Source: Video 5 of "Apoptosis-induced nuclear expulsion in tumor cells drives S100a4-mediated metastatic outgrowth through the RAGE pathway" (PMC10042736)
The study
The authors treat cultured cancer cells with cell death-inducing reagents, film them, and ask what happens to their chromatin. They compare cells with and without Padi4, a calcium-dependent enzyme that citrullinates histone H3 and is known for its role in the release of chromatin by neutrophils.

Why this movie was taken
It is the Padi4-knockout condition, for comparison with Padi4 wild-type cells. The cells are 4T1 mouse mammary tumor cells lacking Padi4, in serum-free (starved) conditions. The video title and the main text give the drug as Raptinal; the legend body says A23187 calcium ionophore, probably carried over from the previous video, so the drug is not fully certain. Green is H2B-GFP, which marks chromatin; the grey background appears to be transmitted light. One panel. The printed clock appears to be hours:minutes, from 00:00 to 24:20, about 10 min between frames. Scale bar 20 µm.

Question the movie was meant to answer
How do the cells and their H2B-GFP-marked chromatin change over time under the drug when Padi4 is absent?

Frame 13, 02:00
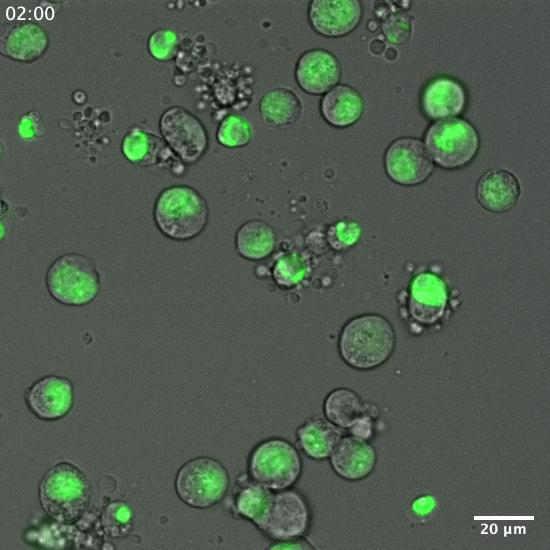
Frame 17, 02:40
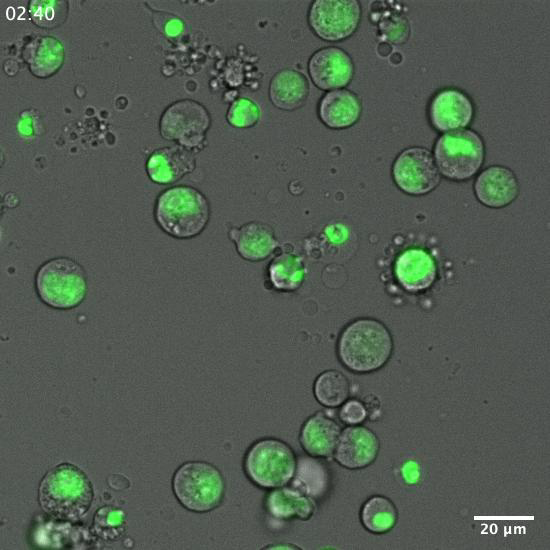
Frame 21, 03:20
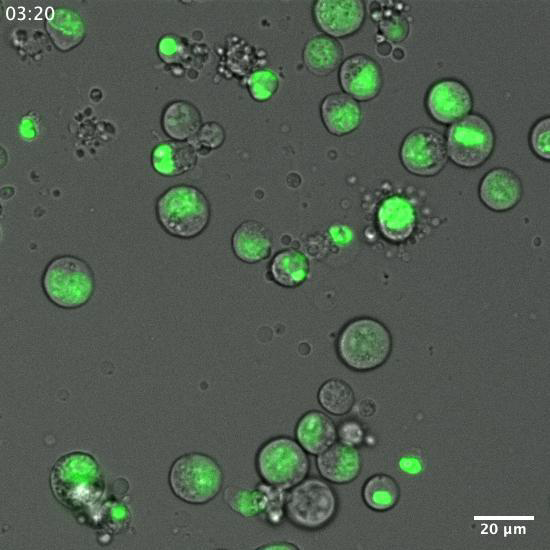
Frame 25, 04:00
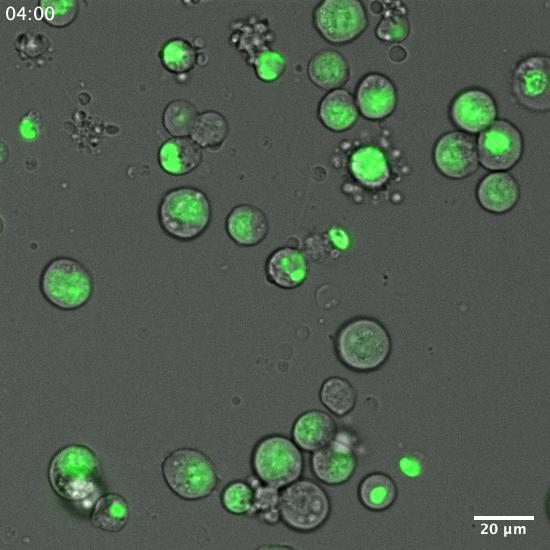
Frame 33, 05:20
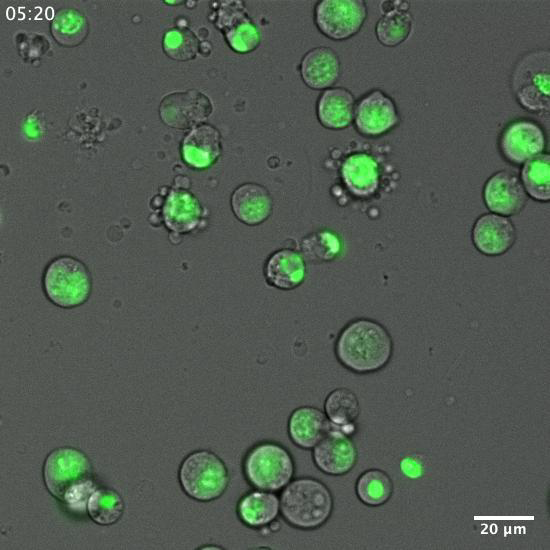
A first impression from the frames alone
Tightly condensed chromatin loosens again hours after death in several Padi4-null remnants. Frames: the scale-bar remnant goes from a small, intensely labelled body to a round, even, dimmer disc of about 12 µm; earlier measurements found its summed signal nearly constant. The notes treat it as a single case, but two others look similar. The central bean is saturated until about 09:00, then softens, and by 18:00-24:20 is a rounder, dim, nearly uniform body. The far upper-left body is intense at 02:00 and clearly dimmer from about 07:00 on, while its neighbouring vesicles stay sharp. By contrast, the compact ball on the mid-left granular body and the one near the bottom stay intense for most of the movie. Inference: pyknosis may be reversible without Padi4 once nuclear surroundings are diluted, through loss of divalent cations, nuclease cutting, histone proteolysis or H2B-GFP detaching from DNA. Padi4 might then control whether chromatin escapes its boundary more than whether it can loosen.

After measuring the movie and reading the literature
Some shrunken Padi4-null nuclei swell again after death
In one film of dying cancer cells lacking Padi4, 2 of 6 tightly shrunken nuclear bodies that could be followed later grew without losing most of their histone signal, one only faded and three changed little, and a body in the film of cells with Padi4 swelled in the same way but further.

No DNA dye, genotype of single cells, membrane marker or z-stack is available, so cause and mechanism are untested; what follows is about H2B-GFP bodies.

Dying 4T1 cells first shrink their chromatin into a bright ball. The paper says that with Padi4 it then expands, and that without Padi4 cells stop at apoptosis, citing this movie. The first reader saw three Padi4-null remnants loosening. Two of the three hold, and an automatic search found 2 of 6 trackable compact bodies doing so; three changed little and one faded.

The remnant above the scale bar clearly swells between about 06:00 and 16:00, from 6.9 to 10.1 µm, roughly tripling in estimated volume, while its signal stays at 65-72k once clipping ends. It rolls and keeps a visible rim; control bodies keep constant signal. Its fluorescent edge also widens, as a sphere's profile would, though slight defocus may contribute.

The central bean swells modestly from about 12:10, with its signal roughly kept. It also turns, so the amount is uncertain.

The upper-left body does not loosen: it loses over half its signal at nearly constant area. That is loss of labelled histone.

In the wild-type Raptinal movie, one hand-measured ball stays compact, is released and becomes an even disc with 4.3 times the area, against 2.1 times for the best knockout body. The knockout event thus resembles a weaker, later version of the paper's own phenotype. My counts (2 of 6 against 1 of 2) cannot say it is rarer without Padi4; that rests on the paper's plots. The proposal that Padi4 controls escape more than loosening is not supported, on one wild-type comparison.

The paper plots condensation then decondensation, and about 20-27% of Raptinal-treated knockout cells scoring positive (Fig. 1j; Fig. 2a), called false positives. Two bodies here suggest some might be real, but the figure is about 8% in another experiment (Fig. 2e), the knockout averages stay contracted, and nobody knows whether the algorithm scored these bodies. Citrullinated histone is essentially absent in knockout blots, which speaks against leftover Padi4 activity in the population but not in one cell. One nucleus in knockout Video 7c also gains a halo, but its brightness rebounds, so it counts only qualitatively.

Late nucleosome release after caspase activation, not connected to PAD4, is in print (PMC4649531), as are passive swelling and cation-controlled compaction. What is left is a small caution about labelling knockout positives, based on one clear and one modest body.

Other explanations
(a) Defocus, rotation or bleaching as main cause: scale-bar about 7% (rolls, keeps a rim, flat controls; edge width doubles, which counts somewhat for it); bean about 25%.
(b) H2B-GFP detaches and fills a membrane-bound sac while DNA stays compact or is degraded: about 25%. The even disc fits; untestable here.
(c) Escaper cell still carrying Padi4: about 10%. Against: no Padi4 band in KO lines, CitH3 essentially absent in KO under Raptinal (Fig. 2f). These are population blots and cannot exclude one cell.
(d) Upper-left body: loss of H2B-GFP (leak, proteolysis or nucleosome release) about 85%, gradual move out of focus about 10%, loosening below 5%.
(e) Reader's proposal that Padi4 controls escape more than loosening: about 10%. The one hand-measured wild-type ball loosens further than either KO body and also stays as a rounded disc; one object per genotype is weak evidence.
(a)-(c) overlap with, and are not exclusive of, a weak common expansion process.

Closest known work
Nearest outside the source: PMC4649531 (opened by passages). Same: caspase-dependent death in HeLa with nuclear shrinkage, then swelling and slow DNA/nucleosome release after about 5 h; NETosis regulators, PAD4-mediated decondensation among those named, were not connected. Differs: other cells and stimuli, DNA dyes, release from swelling cells rather than re-expansion of shrunken bodies.
PMC10042736 (source, opened): same sequence in Padi4WT; KO positives treated as false.
PMC6138659 (opened by passages): passive entropic chromatin swelling in neutrophils; not a knockout.
PMC3694102 (opened by passages): Ca/Mg compact chromatin in permeabilised HeLa, EDTA partly reverses; no dying cells.
PMC12317086 (opened by keyword): only reference-list passages returned.
Not opened, search listing only: PMC6046457 (PAD4-independent NETosis), PMC6817590 (citrullination and calpain).
Left as new: only that 2 of 6 tracked Padi4-null compact bodies in this movie re-expand hours after condensation with most signal kept.

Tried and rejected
- Upper-left body as a third case: rejected.
- Bleaching or gain drift: rejected by flat controls.
- Rotation alone for the scale-bar body: rejected; for the bean: insufficient, not excluded as a contributor.
- Wild-type versus KO frequency from movies: tried, failed. 27 wild-type tracks, only 2 compact: one grows x1.53 with sum x1.00, one shrinks x0.75 with sum x0.75. No ranking possible. The tracker's size and linking limits also select against fast expansion in both movies.
- KO cell near (190,290) that bursts at f87-88 into a blurred cloud, sum within 32 px 108k to 98k: defocus not excluded, not counted.
- Video 7c nucleus: low-threshold area 675 to about 2,350 px; p95 248 to 112, then back to 141; sum 155k, down to 116k, up to 149k. The rebound argues for focus or lamp drift, so qualitative only.
- Video 6c: dim large objects 25 to 40-56 while objects fell 215 to 100 and total signal 8.3M to 1.9M. Loss or bleaching not separable; not used.

